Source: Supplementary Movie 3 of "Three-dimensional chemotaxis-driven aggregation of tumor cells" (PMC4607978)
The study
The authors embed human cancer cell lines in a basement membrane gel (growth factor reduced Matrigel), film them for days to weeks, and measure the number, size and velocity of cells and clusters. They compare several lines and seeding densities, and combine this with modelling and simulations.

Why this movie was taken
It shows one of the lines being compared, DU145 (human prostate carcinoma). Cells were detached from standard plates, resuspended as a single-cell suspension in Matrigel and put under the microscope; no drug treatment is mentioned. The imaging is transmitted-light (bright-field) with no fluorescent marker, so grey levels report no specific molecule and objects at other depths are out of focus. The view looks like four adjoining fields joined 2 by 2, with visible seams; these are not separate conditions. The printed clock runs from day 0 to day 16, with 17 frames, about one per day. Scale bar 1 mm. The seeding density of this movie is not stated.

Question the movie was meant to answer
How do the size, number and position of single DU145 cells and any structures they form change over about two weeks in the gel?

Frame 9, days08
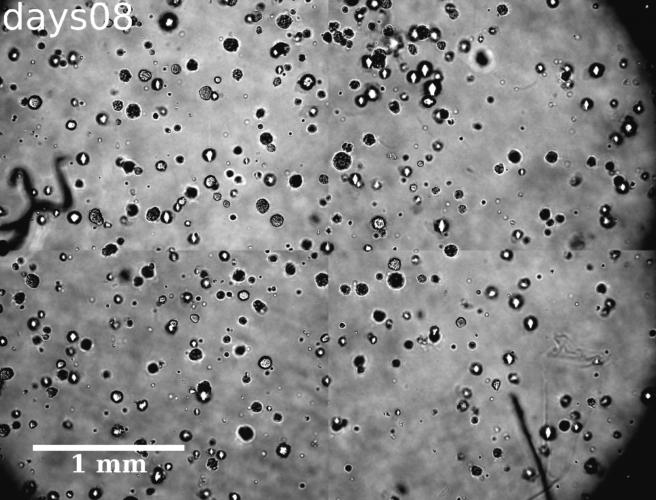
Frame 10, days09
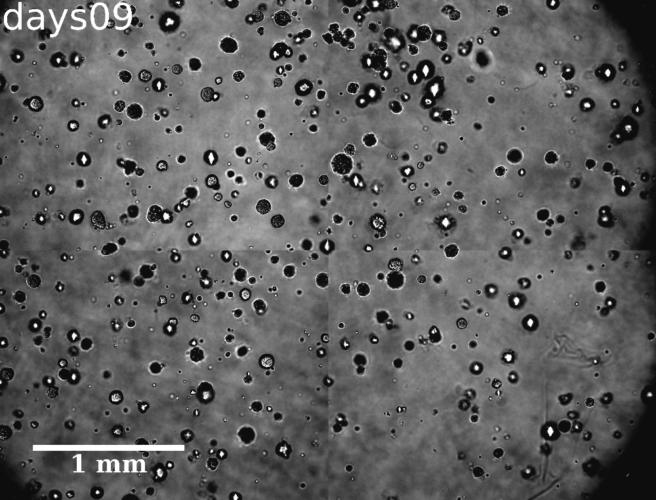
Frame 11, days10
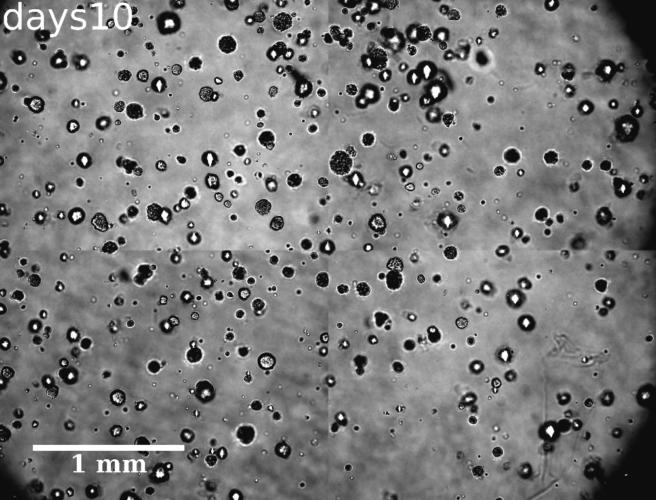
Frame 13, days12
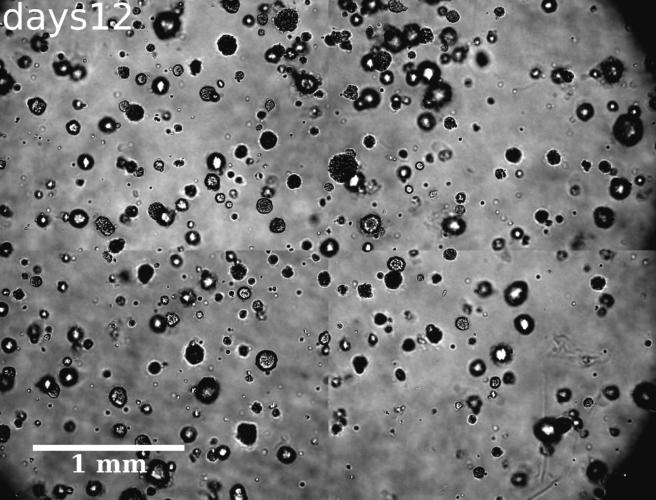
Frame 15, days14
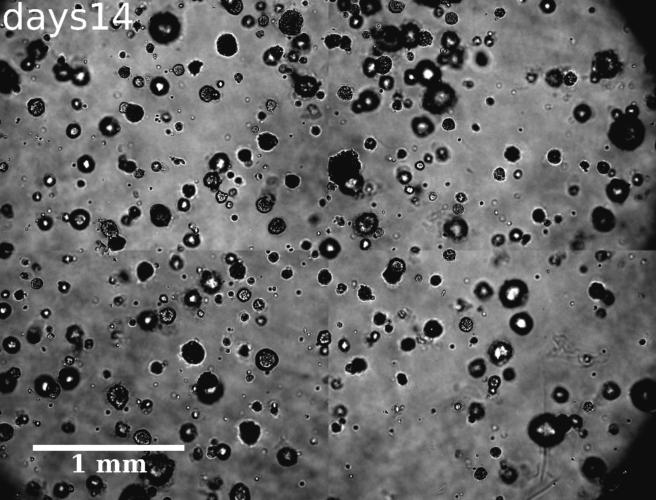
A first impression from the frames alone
Fusion speed differs greatly, perhaps because unlike colonies resist merging. The granular and dark partners touch by day 9. The granular one flattens like a cap, and the boundary is kept until about day 14; by day 15 there is one dark oval. In the chain, two bright-centred colonies first touch at day 15 and share one outline by day 16. The slow pair is optically unlike and the fast pair is alike, which suggests that mismatch in adhesion, tension or secreted matrix sets the delay. Differential adhesion predicts engulfment or persistent boundaries between unlike aggregates. Two cases cannot establish the rule, and optical class may partly reflect depth.

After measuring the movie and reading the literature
Uneven colony fusion times, not explained by looks
In one movie of prostate-cancer colonies in gel, touching pairs took from about one day to more than nine to look like one body, and pairs that look alike did not merge measurably more often (8 of 18) than pairs that do not (8 of 19).

The test that would settle depth, a z-stack, does not exist for this movie, and the test of the likeness rule has low power. With that said first: in one DU145 movie, like pairs became one outline in 8 of 18 cases and unlike pairs in 8 of 19 (p 0.96). The proposed rule that unlike colonies resist merging is not supported.

Both chosen events are seen. The granular and dark colonies meet at about day 9 and are one dark oval by day 15. The cap shape lasts only frames 10-11; then the granular colony is round again. The bright-centred pair joins at day 15 and at day 16 is one outline that is still notched (solidity 0.90).

Evidence for the first reader's view must be stated. In 18 pairs scored by eye, 5 of 8 like and 4 of 10 unlike fused (p 0.46), and within two days 4 of 8 like but 1 of 10 unlike. One of those four is the unfinished chain pair. A modest effect is therefore not excluded. But like pairs #7, #35 and #69 stay two-lobed for at least 9, 6 and 5 days, while unlike #17 and #64 join in about 2 and 3. The spread exists among like pairs alone, so mismatch is not needed to produce it.

Does optical class mean biology? Core brightness and halo are anti-correlated, and the classes occur among tiny early objects and in other lines, which suits position relative to focus. Against this, there is no tilt across the field, per-colony stability fits a phenotype equally, and the population brightness shifts coincide with exposure changes, so I do not use them.

For the slow pair, fitted circles overlap by 6.7 px, about 44 um, at frame 15, which suggests partial stacking; but overlap is zero at frames 11-12, where the colonies look truly in contact. Stacking can explain part of the delay, not certainly all. The later area drop, 520 to 317 px, fits compaction or stacking. The cause is untested.

The source paper reports rare DU145 merging by growth into contact (Figure 1D,E) and times no pair in what I read. The nearest opened work, PMC7387529, finds unlike spheroids fuse nearly as fast as the faster like pair; PMC8358442 shows a matrix coat can block coalescence.

What is left is a rough spread of projected merging times in one movie: real, ordinary in kind, and of low interest until imaged in depth.

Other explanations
1. Mismatch in adhesion, tension or matrix slows unlike pairs (about 10%). For: the two chosen cases; the eye-scored lean (5 of 8 against 4 of 10; within 2 days 4 of 8 against 1 of 10), not significant. Against: 8 of 18 against 8 of 19 in the automatic score; unlike #17 (about 2 days) and #64 (about 3 days) join fast; like #7, #35 and #69 stay two-lobed for 9, 6 and 5 days or more. No molecule was imaged.
2. Each colony's own coat or maturity sets the delay (about 20%). For: spread among like pairs; coats and age slow or block fusion elsewhere. Against: nothing measured; untested here.
3. Partial engulfment or simple slow fusion with compaction in true contact (about 10%). For: cap at frames 10-11, zero overlap at 11-12, area drop 520 to 317 px. Against: the granular partner rounds up again at 12-15.
4. Size, crowding or growth push (about 5%). For: the paper says DU145 merges by growth into contact. Untested.
Daily sampling (about 1 day error) and blurred rims add noise to all of these but cannot turn 1 day into 9.

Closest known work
Nearest opened: PMC7387529 (passages). Same question, like against unlike spheroid pairs: unlike pairs fuse almost as fast as the faster like pair (7.7 against 8.4 and 3.8 um/h, 12 pairs each). Differs: two normal cell types, hanging drops, known identities. It speaks against a general unlike-is-slower rule.
PMC8358442 (opened, passages): ovarian cancer spheroids with a matrix coat do not coalesce while immature ones do. Same kind of fusion block; differs in cell type and suspension culture.
PMC4607978 (source, opened): same experiment, rare DU145 merging by growth, no lag.
PMC9461702 (opened, passages): automated fusion kinetics of progenitor spheroids by maturation; method precedent.
PMC5338862, PMC4366230 (not opened, abstract openings only): coalescence of tumour aggregates in 3D Matrigel.
PMC2910720 (not opened, abstract opening only): cadherins and p120 in DU145.
Left as new: only the rough spread of projected merging times in one DU145 movie.

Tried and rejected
First tracking script read keys instead of values and gave false zero correlations; fixed in a check. One script failed on syntax. Field tilt as an independent depth check: none found. Population brightness shifts as evidence of focus change: withdrawn, because the strong steps coincide with exposure changes. Solidity is a poor fusion score in crowded spots (neighbour chains), so an eye score was added; it is unblinded, hand-picked and small. Counting the still-notched chain pair as fused favours like pairs; without it 4 of 8. Positive control: the focal pair's solidity rises from 0.79 (frame 13) to 0.94-0.96 (frames 15-17), so the score detects a visible fusion. Circle overlap was fitted in the focal pair only; overlap in #37, #42, #56 and #65 was judged by eye. The search for optical classes as defocus found nothing relevant; that reading rests on general optics.

